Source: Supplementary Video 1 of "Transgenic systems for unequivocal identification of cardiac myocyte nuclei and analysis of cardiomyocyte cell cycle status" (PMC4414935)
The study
The authors make mouse embryonic stem cells and mice carrying a red reporter for the nuclei of heart muscle cells (cardiomyocytes), to be used for counting these cells and following their cell cycle.

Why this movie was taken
It is part of the first test of the reporter in culture. Transgenic mouse embryonic stem cells (G4 hybrid line) were differentiated in suspension into embryoid bodies, which are rounded cell aggregates. The construct is human histone H2B fused to mCherry (red), driven by the cardiac αMHC (Myh6) promoter; the H2B fusion is meant to keep the red protein on chromatin. Single panel, live, low magnification, several aggregates in view. The first frame has a dim red background with aggregates as dark shapes, and the last has a black background; the illumination probably changes, but the paper does not say so. Day of differentiation, any puromycin selection and frame interval are not stated for the movie (a related still is day 14). Scale bar 100 µm.

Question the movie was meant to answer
Where in the embryoid bodies is the red signal, and how do labelled and unlabelled regions behave over time?

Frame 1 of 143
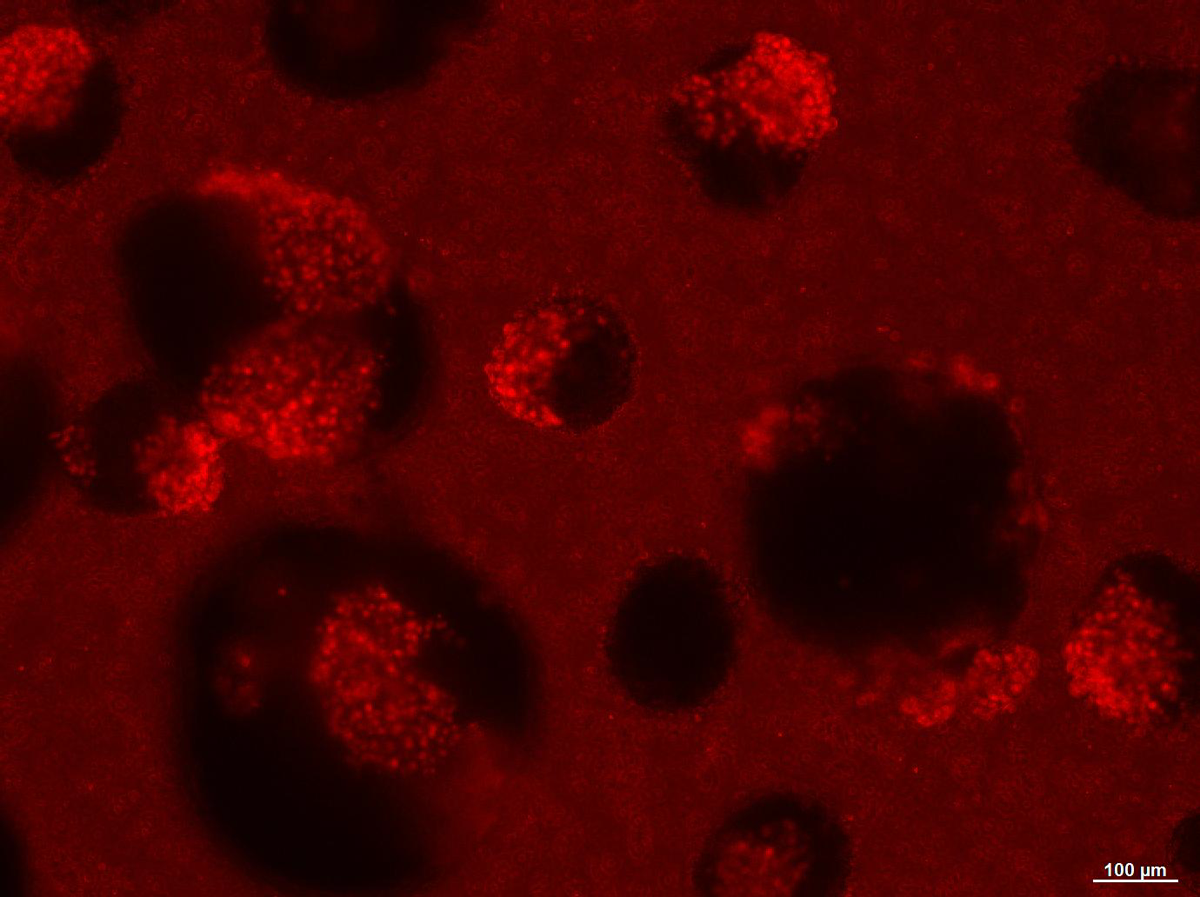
These embryoid bodies are aggregates of differentiating mouse embryonic stem cells, in which only some cells take the cardiac path. Cells that become cardiomyocytes switch on the αMHC promoter, here driving H2B-mCherry, which incorporates into chromatin and so marks nuclei rather than contractile machinery. In other embryoid body cultures, immature cardiomyocytes fire spontaneously, calcium release drives their sarcomeres, and gap junctions spread excitation so that patches beat together. The movie can therefore test whether the reporter-positive regions are the ones that contract, with the nuclei serving as passive tracers of tissue motion.

Cardiac differentiation is already well under way and strikingly regional. H2B-mCherry appears as dense fields of separate dots, as expected for individual nuclei, and these fields occupy one side or a cap of many aggregates while the rest stays unlabelled. The largest aggregates carry either a coherent island or scattered clusters at the rim, and one small aggregate shows no clear signal. Such grouping probably reflects local mesoderm-inducing signals and descent from shared progenitors. The unlabelled parts are tissue silhouetted against background light, probably non-cardiac cells or cells not yet expressing αMHC, although labelled nuclei deep inside could be hidden. One still frame cannot show whether any patch is beating.

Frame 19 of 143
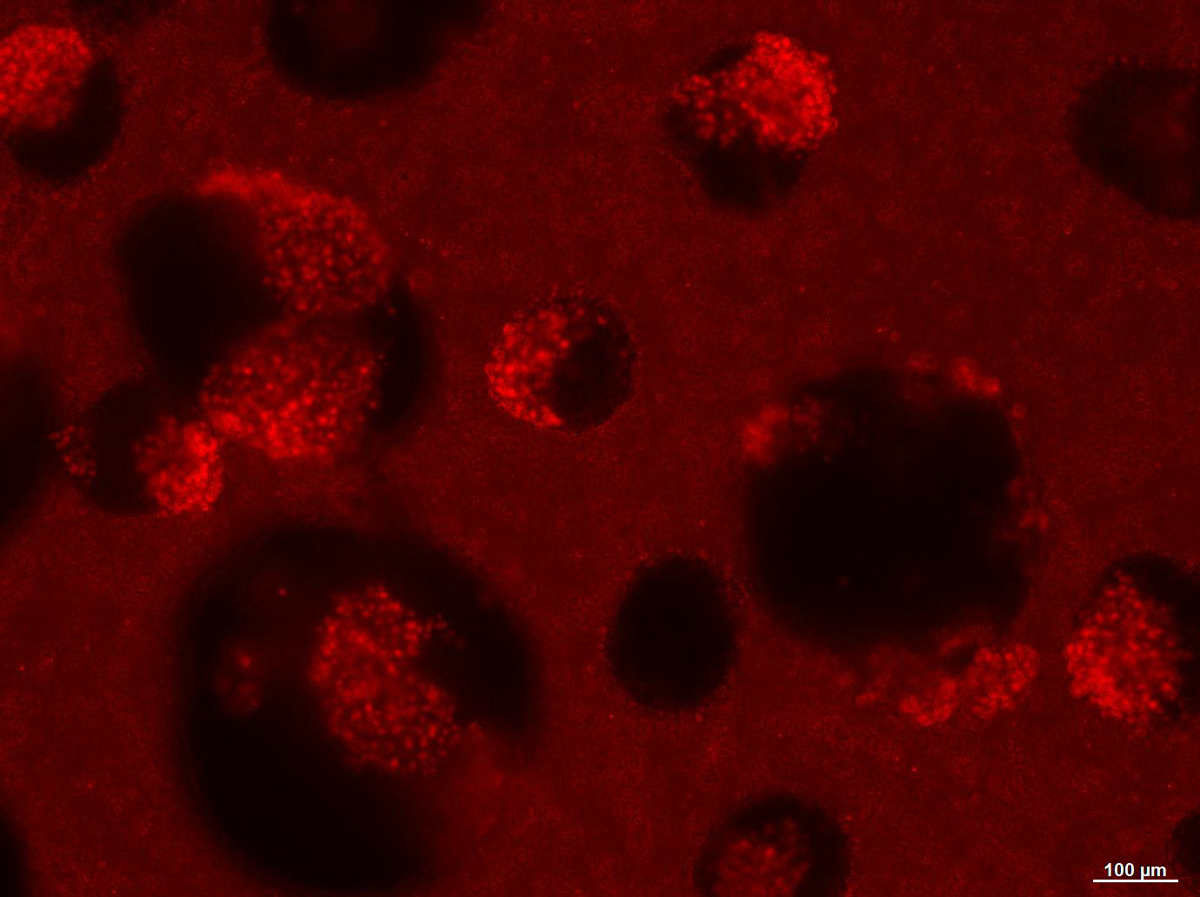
The embryoid bodies are beating. The H2B-mCherry nuclei of each labelled patch jump together by a few micrometres, less than half a nuclear diameter, and return within about two to four frames, as expected when coupled cardiomyocytes fire, shorten and relax. The island of the largest aggregate twitches around frame 3, the mid-field crescent at 6, the paired caps at 11 and the upper isolated aggregate at 16, while the labelled aggregate beside the large rounded one has already beaten twice, at 3 and 18. The nuclei draw closer within most patches, so this is local shortening rather than drift, and different aggregates move at different moments.

By frame 19 most patches are back at rest, but the large rounded aggregate is still recovering. Its rim clusters have been pulled along the rim three times, around frames 8, 11 and 18, with the right-hand clusters moving about 4-7 µm, close to a nuclear diameter. It twitches more often than its neighbours, perhaps because it holds several active foci. The reporter was built to mark nuclei, and here those nuclei also act as passive tracers showing that the αMHC-positive territories contract.

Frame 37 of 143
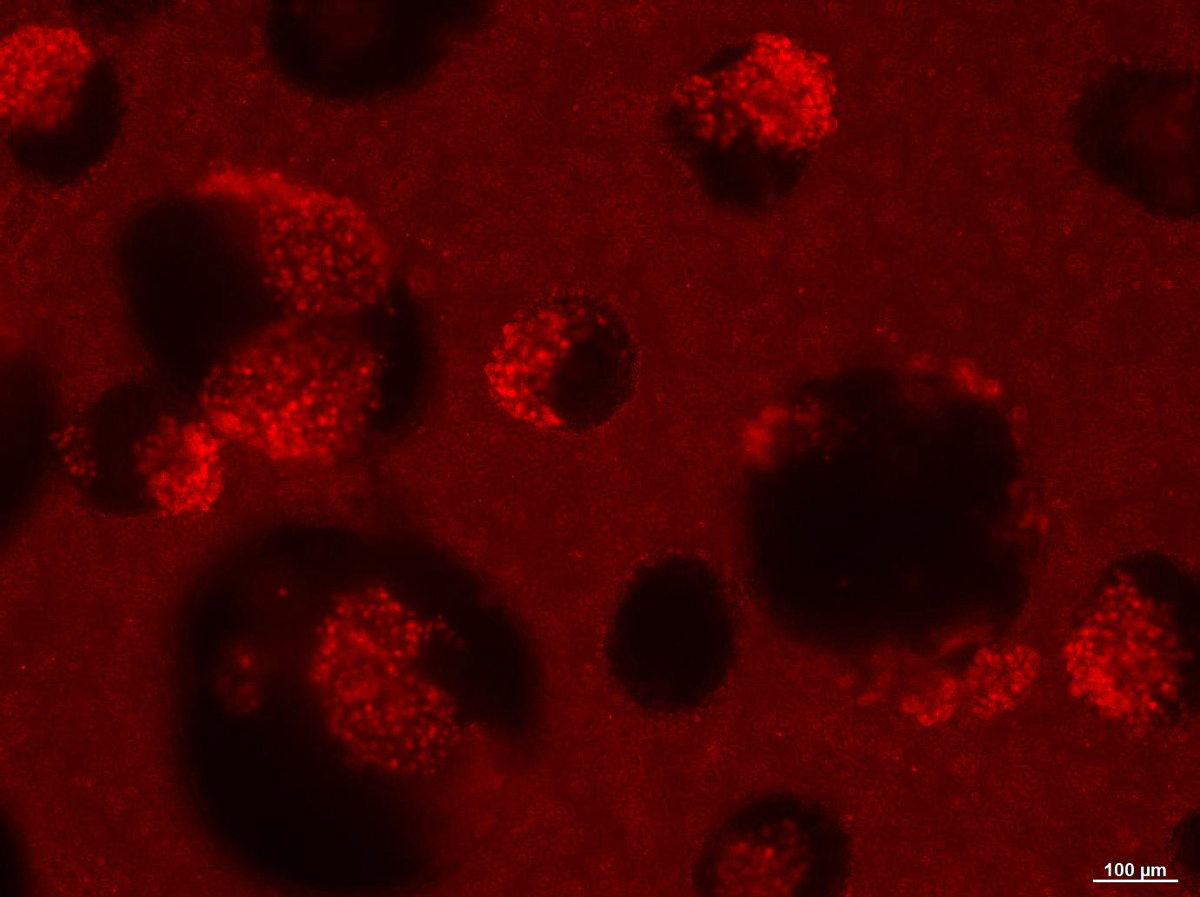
Each embryoid body goes on beating to its own rhythm. The crescent contracts again at frame 23, 17 frames after its last beat, the island of the largest aggregate at about 25 after 22 frames, the paired caps at 31 after 20, and the labelled aggregate beside the large rounded one at 32 after 14. Separate aggregates have no gap junctions between them, so each should need its own pacemaking cells. Mouse embryonic stem cell-derived cardiomyocytes can fire on their own, helped by weak inward-rectifier current (PMC4575154).

The two caps shorten in the same frames, each by about 1.3-1.5%, so they probably share one excitation across their contact. The large rounded aggregate is less orderly. Its right-hand rim clusters and lower lobe move at 23 and 35, roughly every 12 frames, while the upper rim gives large pulls at 18 and 37 and is still displaced at 37.

The unlabelled part of each aggregate moves when its own cardiac patch does; even the outer edge of the largest aggregate shifts at its island's beat, which fits passive dragging. The small wholly unlabelled aggregate has no comparable beat. It is jostled by half a micrometre or less, mostly when the rounded aggregate beats, probably through the medium.

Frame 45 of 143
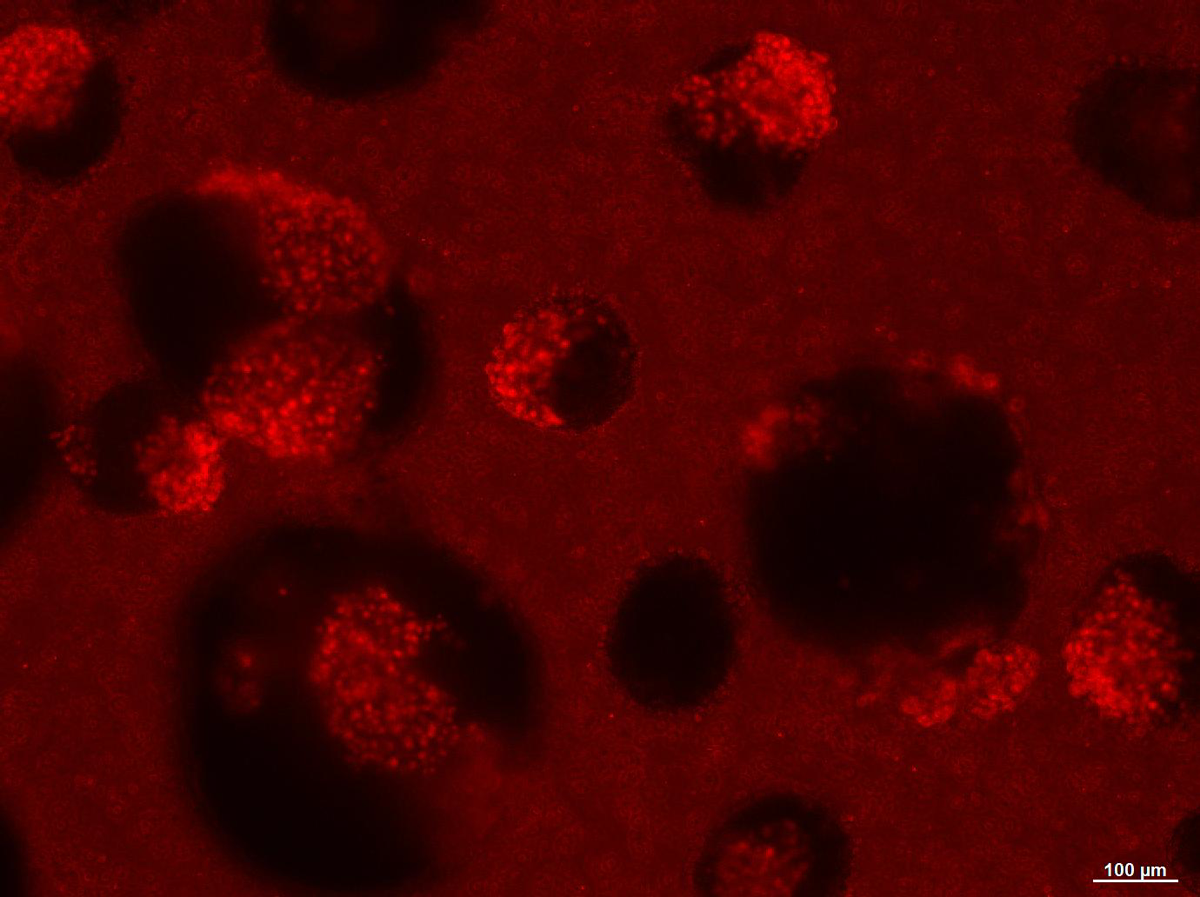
The beating passes from one embryoid body to another in these few frames. The crescent contracts at 39, 16 frames after its last beat, so its rhythm is steady. The island of the largest aggregate shortens at 43-44 and is nearly relaxed again by 45, and the paired caps have just begun to contract at 45, moving together once more.

The island's beat reaches beyond its labelled nuclei. The outlying nuclei and small cluster elsewhere in the same aggregate jump by about 3-4 µm in the same frames, and the dark outer edge shifts too. The outlying cardiomyocytes may be excited with the island or simply carried by it, and nuclear motion alone cannot say which.

The large rounded aggregate is between beats. Its upper rim, displaced at frame 37, has recovered, so the slightly different rim position at 45 is relaxed tissue rather than settling or rotation.

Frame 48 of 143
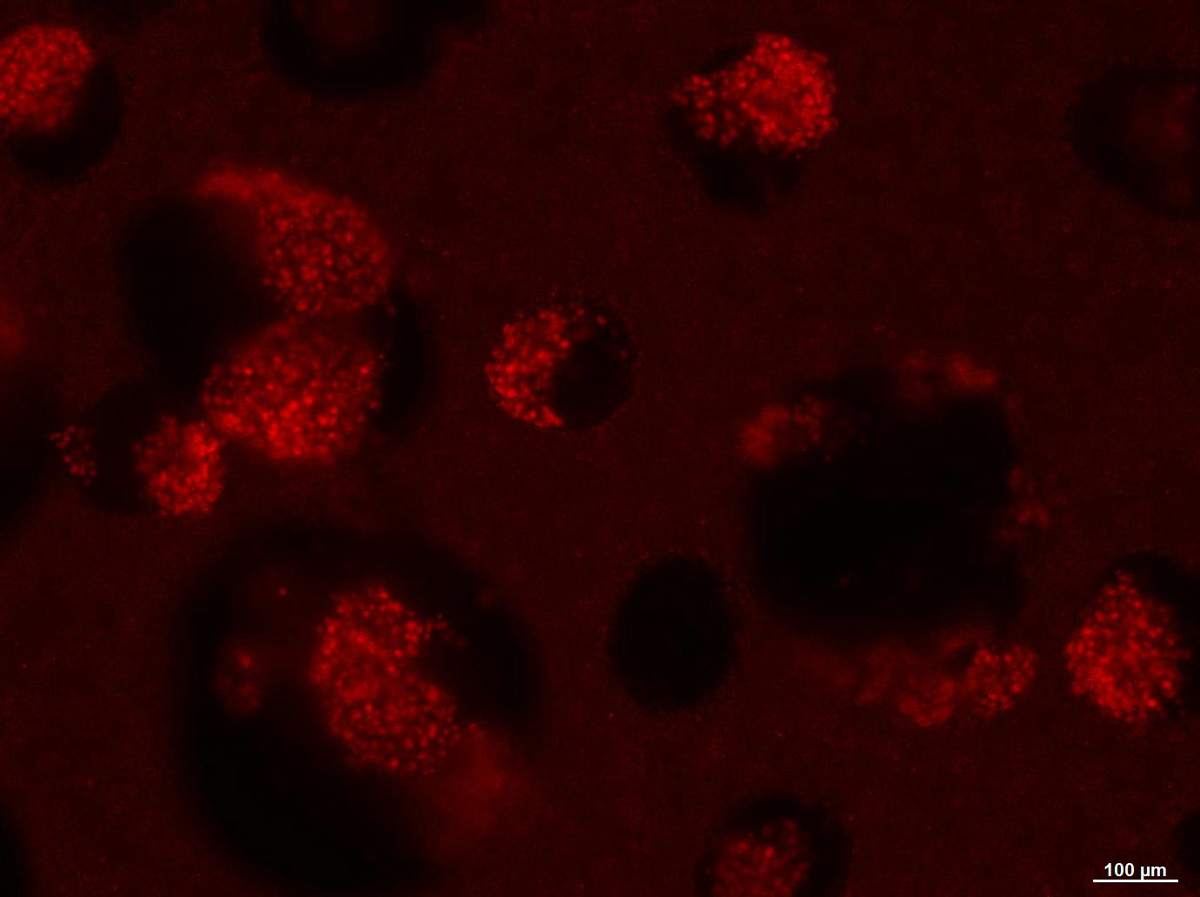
The paired caps complete the contraction begun at frame 45, peaking together at 46, and the labelled aggregate beside the large rounded one beats at 48. The transmitted background light starts to fall at 46, uncovering more probable reporter expression than was visible before. Beating continues through the change, so the motion belongs to the tissue and not to the illumination. The H2B-mCherry nuclei stay visible as the medium darkens, so their signal is emitted by the labelled cells themselves.

In the largest aggregate, a diffuse glow now stands out beside the sharp island, where it had blended with the medium. Fainter glows also emerge in aggregates at the edges of the field. These are probably cardiomyocyte nuclei above or below the focal plane, although autofluorescence is possible. Two of those edge aggregates had already been twitching when they were only dark silhouettes, which favours cardiomyocytes. Since the glows emerge as the background falls, this is unmasking rather than new αMHC activation. My first account therefore probably underestimated the labelled territory, whereas the small aggregate without signal still shows none.

The rim of the large rounded aggregate is also displaced around 47-48, though falling light makes its soft edges harder to follow.

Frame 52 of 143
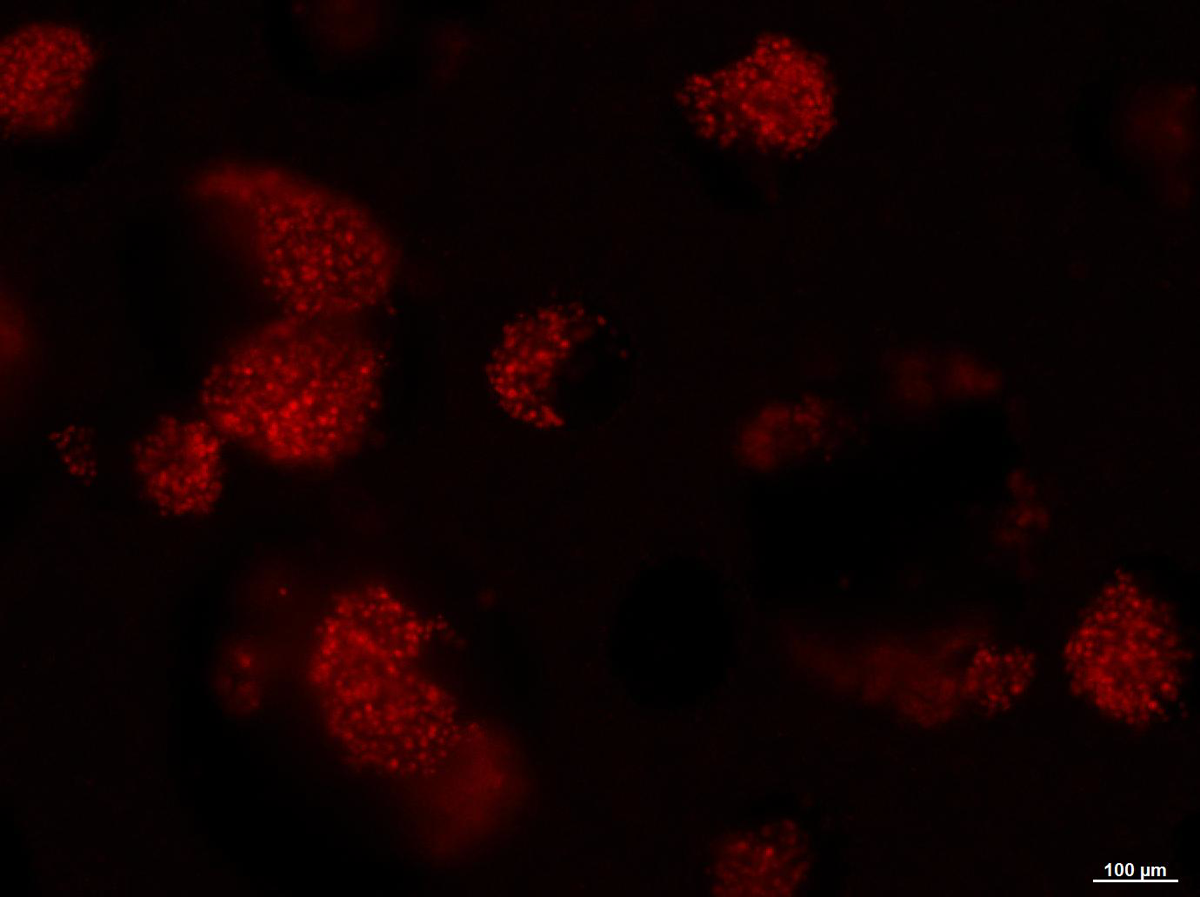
The embryoid bodies have not changed their cardiac pattern, but with background light almost gone, H2B-mCherry emission alone now shows where αMHC-active cells lie. The caps and islands persist as fields of separate nuclei, while the unlabelled parts fade with the medium. The small unlabelled aggregate stays darker than its surroundings without even a diffuse glow, so it probably contains few or no αMHC-expressing cells, though deep ones could be missed.

The diffuse lobe beside the largest aggregate's island now has a clear outline. This favours a coherent out-of-focus cardiac patch over general tissue autofluorescence, without proving it. In the mid-field aggregate with a crescent of labelled nuclei, a few isolated nuclei lie at the edge of its unlabelled part, so the cardiac territory is not perfectly sharp-edged.

Most patches are between beats in this short interval. The right-hand rim clusters and lower lobe of the large rounded aggregate contract again at about frame 49, 14 frames after their last beat, and the upper isolated aggregate is just starting to shorten at 52. The smoother look of the lower lobe comes with the fading background and need not reflect movement.

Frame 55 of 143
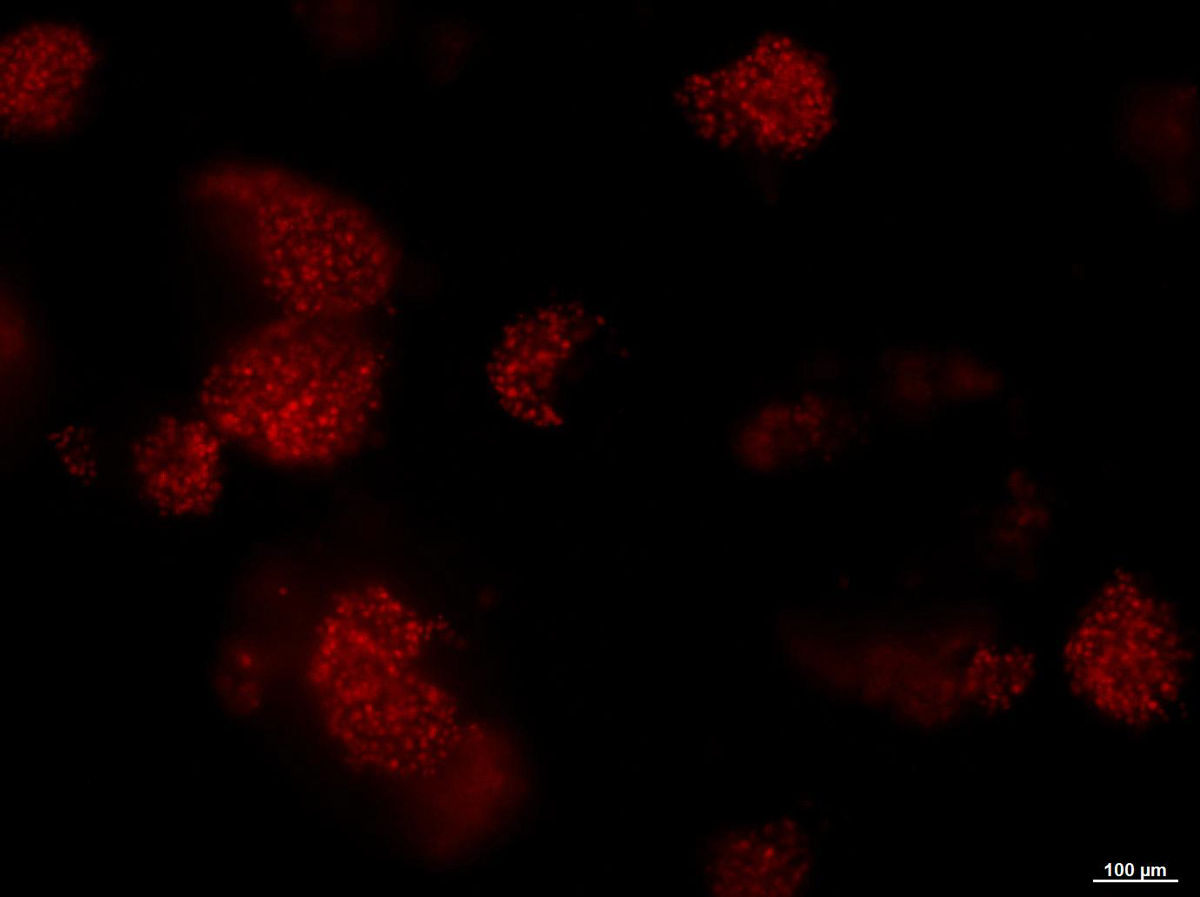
The beating continues in the dark. The upper isolated aggregate reaches its contraction at frame 53, 19 frames after its previous beat, and by 55 the H2B-mCherry nuclei of the crescent have begun to draw together, again 16 to 17 frames after their last contraction. The largest aggregate's island and the paired caps are near rest, so this is a pause between beats for them.

With the background light now essentially gone, the small unlabelled aggregate has merged into the dark medium, so it emits nothing detectable. It works as an internal negative control: embryoid body tissue does not glow visibly here just by being tissue, at least above the display's black level. The unlabelled core of the large rounded aggregate is similarly dark between its rim clusters. This strengthens the view that the soft lobe beside the island and the faint glows elsewhere come from out-of-focus αMHC-expressing cardiomyocytes, although light scattered from bright neighbouring nuclei probably adds to the faintest haloes. The unlabelled cells are still there but can no longer be seen, so their passive pulling now has to be inferred from labelled nuclei alone.

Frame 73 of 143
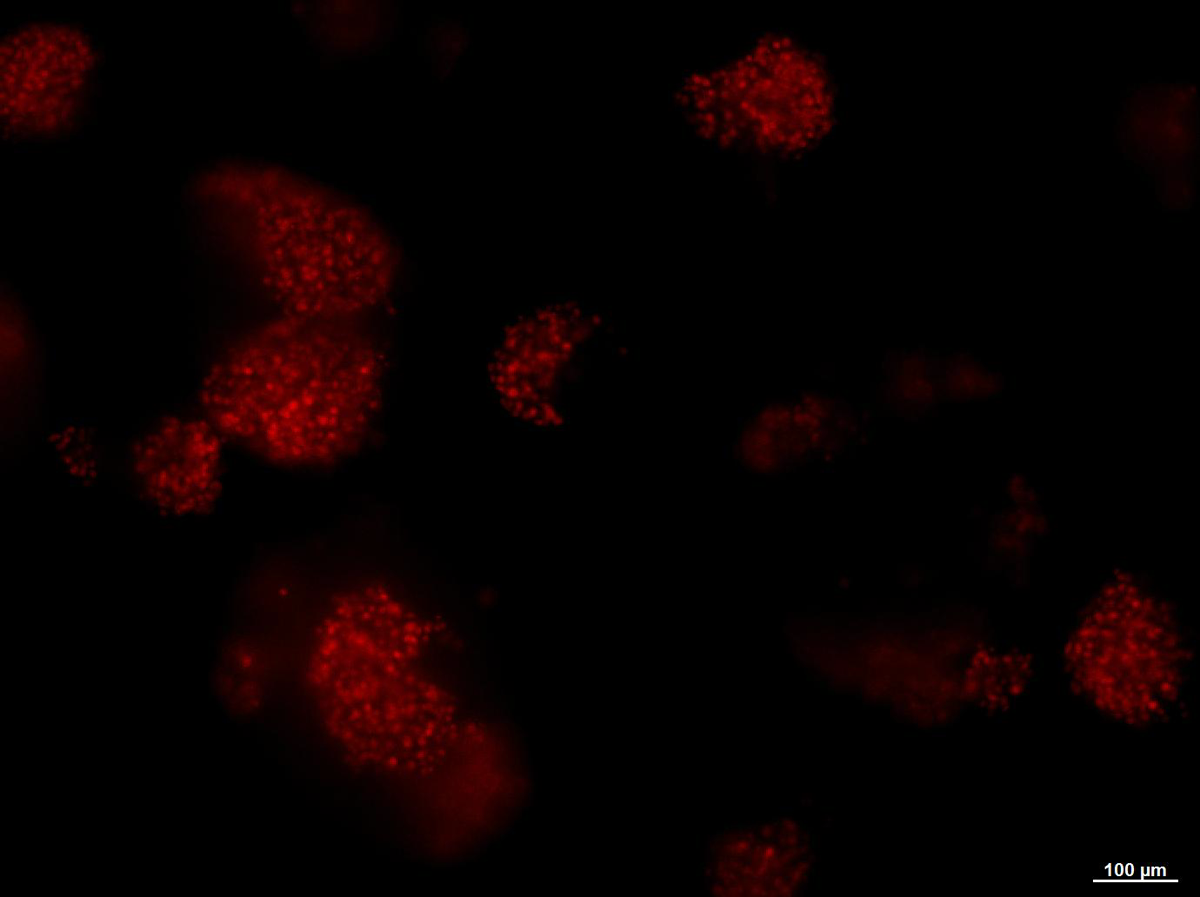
Every clearly labelled cardiac patch beats in this interval, and frame 73 catches several in contraction. The crescent's nuclei are fully drawn together, its isolated outlying nuclei shifted by about 3 µm, and the island of the largest aggregate is just relaxing from its beat at 72. The paired caps are at rest, having contracted together at 67. Neighbouring embryoid bodies therefore sit at different phases of independent cycles. The soft lobe beside the island moves in step with it, which supports an out-of-focus part of the same beating tissue.

In the large rounded aggregate the right-hand rim clusters are displaced by about 7 µm, nearly a nuclear diameter, toward the labelled lower lobe, which itself moves about 2 µm. This repeats the pull at 62 and comes 11 frames later, so rim cardiomyocytes are shortening around the dark core in a regular cycle. The cluster on the opposite side peaks earlier, at 59 and 71, two to three frames ahead. That lead could mean slow spread of excitation around the rim or separate foci that stay roughly in step.

The faintest H2B-mCherry glows dim a little and then level off by about frame 66, which fits the remaining loss of background light better than bleaching or loss of a stable histone fusion.

